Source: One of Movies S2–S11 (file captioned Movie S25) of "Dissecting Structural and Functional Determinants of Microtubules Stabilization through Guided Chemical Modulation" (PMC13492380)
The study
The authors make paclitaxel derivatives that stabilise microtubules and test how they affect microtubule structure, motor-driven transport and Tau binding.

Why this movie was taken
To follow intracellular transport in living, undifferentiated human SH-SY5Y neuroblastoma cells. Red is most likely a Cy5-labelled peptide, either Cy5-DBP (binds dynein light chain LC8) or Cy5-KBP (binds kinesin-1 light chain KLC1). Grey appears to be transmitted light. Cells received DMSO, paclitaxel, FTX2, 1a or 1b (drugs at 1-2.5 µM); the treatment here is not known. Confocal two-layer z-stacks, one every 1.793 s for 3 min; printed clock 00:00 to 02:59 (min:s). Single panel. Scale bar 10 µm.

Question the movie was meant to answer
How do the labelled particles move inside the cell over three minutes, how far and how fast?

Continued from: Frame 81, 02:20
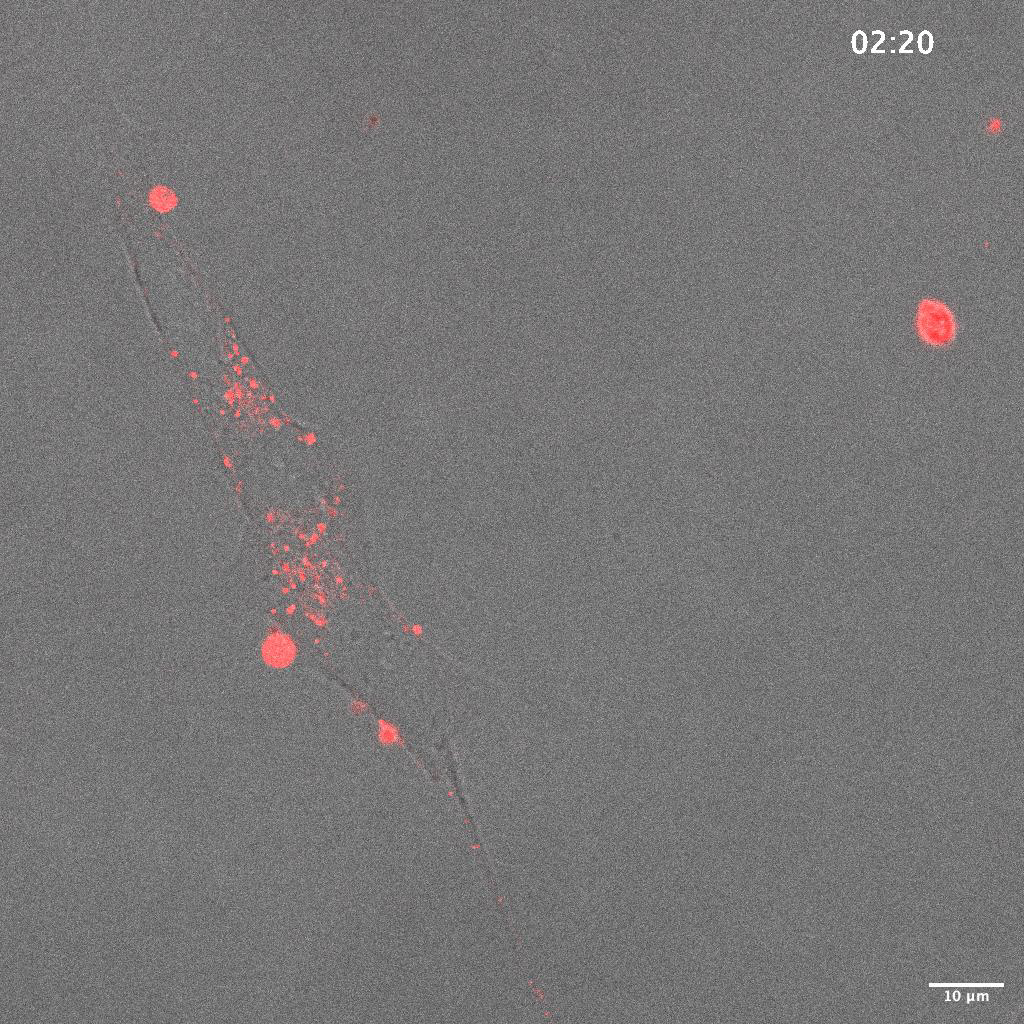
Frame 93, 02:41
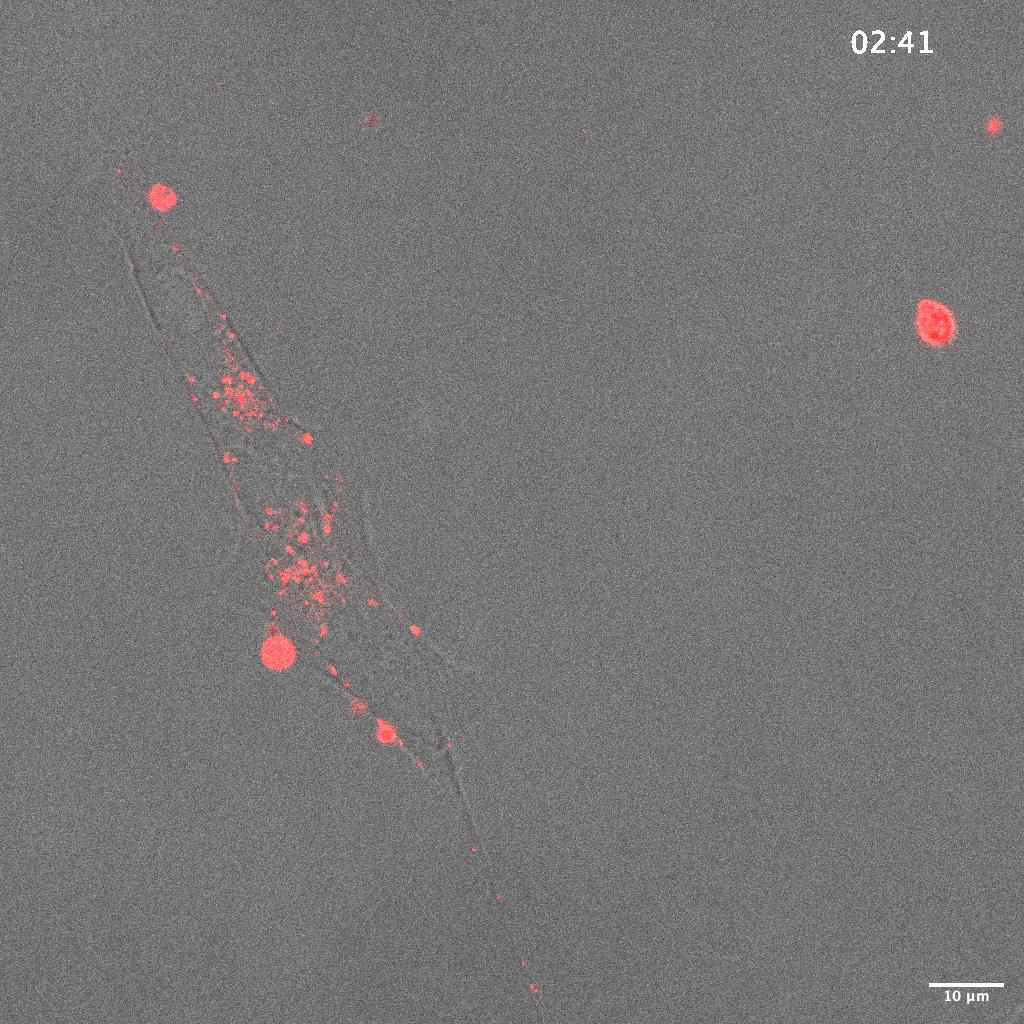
The cell keeps shuttling cargo in both directions, at different speeds on neighbouring routes. At the tapered end, a punctum comes inward from near the tip, about 6 µm between 02:32 and 02:37, near 1.2 µm/s, and stops short of a small file that has edged less than 2 µm outward from the perinuclear cluster. Dynein would suit the run if minus ends lie near the nucleus; the meeting of the two makes the file look longer than it is.

On the opposite margin, one punctum creeps about 4 µm toward the nucleus by 02:38, only about 0.2 µm/s overall, as expected if pauses or opposing motors hold it back. It meets a second punctum moving slightly outward, and afterwards only one bright spot is resolved, so joint travel, passing and defocus all remain possible.

From the process base, one punctum travels about 5 µm inward along the margin between 02:29 and 02:39, near 0.5 µm/s, with another behind it. By 02:41 the leading spot lies about 1 µm farther out, perhaps the start of a reversal. On the margin with the large stationary punctum, the small cargo on its nuclear side leaves and probably covers about 5 µm toward the cluster by 02:36, near 0.3 µm/s. The large punctum and two puncta in the process stay nearly in place, so local tethering persists beside active routes.

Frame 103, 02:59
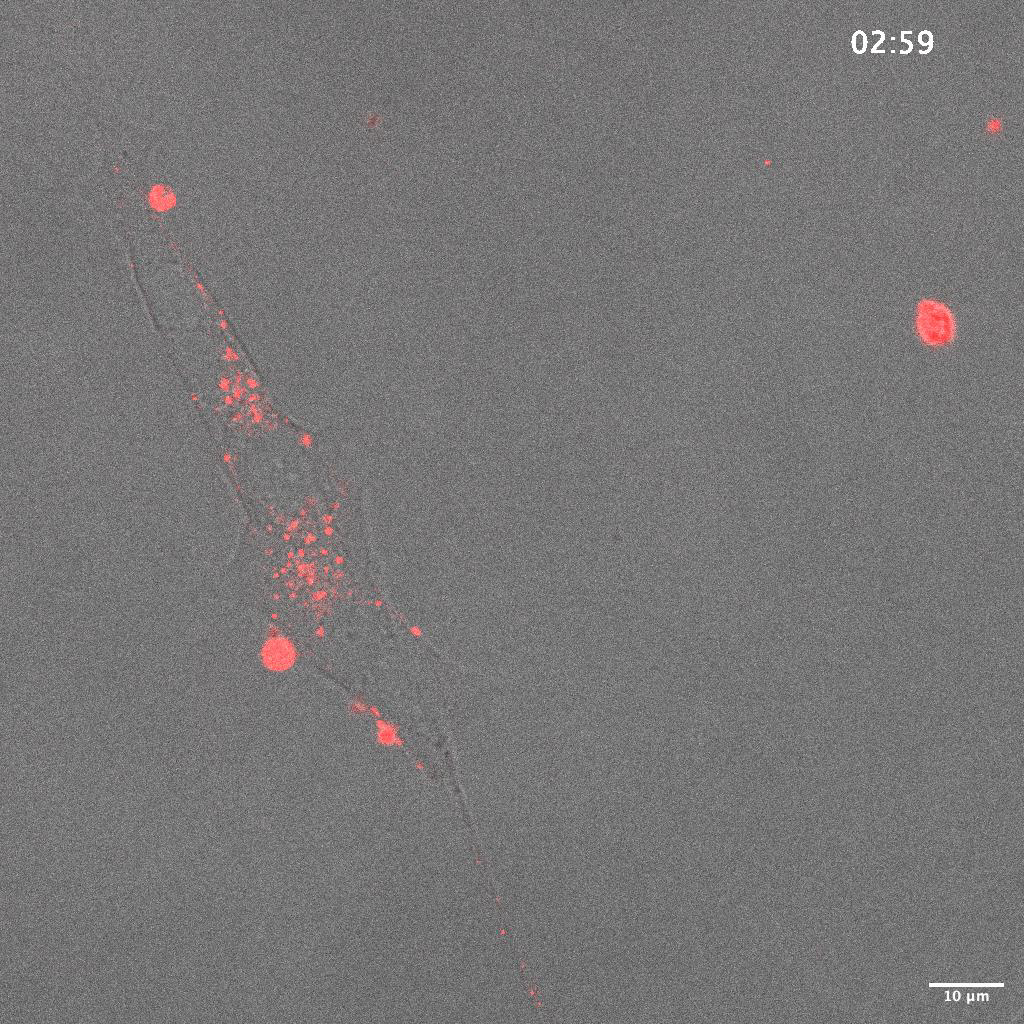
The cell ends the three minutes still combining local shuttling with anchored cargo. On the margin toward the long process, traffic turns outward: one punctum probably moves about 5 µm between 02:43 and 02:50, near 0.8 µm/s, and stops against the nuclear side of the fixed body there. A second follows the same path from 02:48, covering 6-7 µm by 02:57 at a similar speed, and by 02:59 only one spot is resolved beside the body. Two runs along one line, opposite to the earlier inward traffic, suggest a shared microtubule route used in both directions.

At the tapered end, a spot probably moves outward about 3 µm between 02:41 and 02:45. From 02:48 a punctum approaches from the tip side, about 3 µm inward by 02:52, then brightens, halts 4-5 µm beyond the cluster edge and creeps about 1 µm closer by 02:59. Other puncta stay at the edge, so a contribution from there cannot be excluded.

The large marginal punctum and several process puncta stay nearly in place. Puncta within the larger perinuclear cluster look more separate, through rearrangement or a focus change, without dispersing.

Across the movie, likely runs of 3-10 µm at about 0.3-1.6 µm/s, broken by pauses and reversals, fit motor transport. Without knowing the treatment or seeing a matched control, no drug effect can be inferred.

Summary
This SH-SY5Y cell keeps most Cy5-peptide cargo in two stores flanking the probable nucleus and shuttles a minority along its margins. The discrete puncta suggest vesicles, probably endosomes or lysosomes, moved along microtubules by kinesin-1 and dynein, although neither motor nor track is visible. By 00:05 one cargo had probably run about 5 µm outward. Traffic at the tapered end then reached the tip by 00:14 and returned about 10 µm by 00:35. The two ends did not act in step: at the process base a punctum went out by 00:38, another came in between 00:57 and 01:13, and one swung out and back by 01:31, while near the tip two puncta probably sped outward together at 00:59-01:03. Inward runs followed on several routes: 01:25-01:35, 01:54-02:08 and 02:29-02:39. Two outward runs along the process-base margin closed the movie. Throughout, the large marginal punctum stayed nearly in place, yet small cargo left it and another probably slipped past it, so its anchoring is local rather than a blocked track.

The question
The movie answers this partly. Most particles stay in the stores or move locally. The mobile minority probably travels 3-6 µm per run, with two interrupted inward trips near 10 µm. Speeds are mostly 0.3-1 µm/s, with short bursts near 1.5 µm/s and creeping cargo at about 0.2 µm/s. The clearest runs are outward at 00:00-00:05, inward at 00:17-00:35 and 00:57-01:13, inward at 01:25-01:35 and 01:54-02:08, and inward at 02:29-02:39. Crowding, similar-looking puncta and defocus still make many identities uncertain, and linking frames several seconds apart easily reverses a direction. Runs, pauses and reversals can arise from opposing motors on one vesicle without further regulators (PMC10662051). Peptide, treatment and microtubule polarity are unknown, so direction cannot be assigned to a motor, nor speed to a drug. If the peptide is the LC8 ligand, a further caution applies: LC8 partners and the dynein intermediate chain bind the same grooves, so binding LC8 need not mean riding on dynein (PMC3995210).

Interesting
1. The cell keeps two stores, one on each side of the nucleus, through all three minutes. In the movie captioned as the DMSO control for the dynein-binding peptide, cargo instead curves around a wide nucleus. Cell shape could explain this: a narrow spindle leaves room only at the nuclear ends. Two microtubule-organising regions or drug-altered arrays are alternatives. The arrangement is clear; its cause is a guess. Imaging EB3 comets, γ-tubulin and LAMP1 in DMSO and treated cells of matched shape would test it.

2. Two large bodies, one near the tapered tip (about 4 µm) and one beside the larger store (about 5 µm), separate by about 2.4 µm, while a third, farther toward the long process, stays in register with the off-cell bodies, which share a drift of about 0.8 µm. The bodies are probably attached to the cell surface. Because the third does not move, local cortical flow or membrane movement fits better than elongation of the whole cell. I am confident of the separation, but not of its cause. Membrane and F-actin labels, with myosin II inhibition, would help.

3. The margin opposite the large resident punctum carries a string of puncta toward the tapered end for most of the movie, but few at 02:59. The loss comes mainly after about 02:30, while the cell's total signal is steady, so gradual bleaching is an unlikely cause. Some of these puncta moved 3-4 µm toward the store beforehand, so net retrieval is plausible; local defocus remains possible. Full-depth imaging, photoactivated cargo and acute dynein inhibition would separate these.

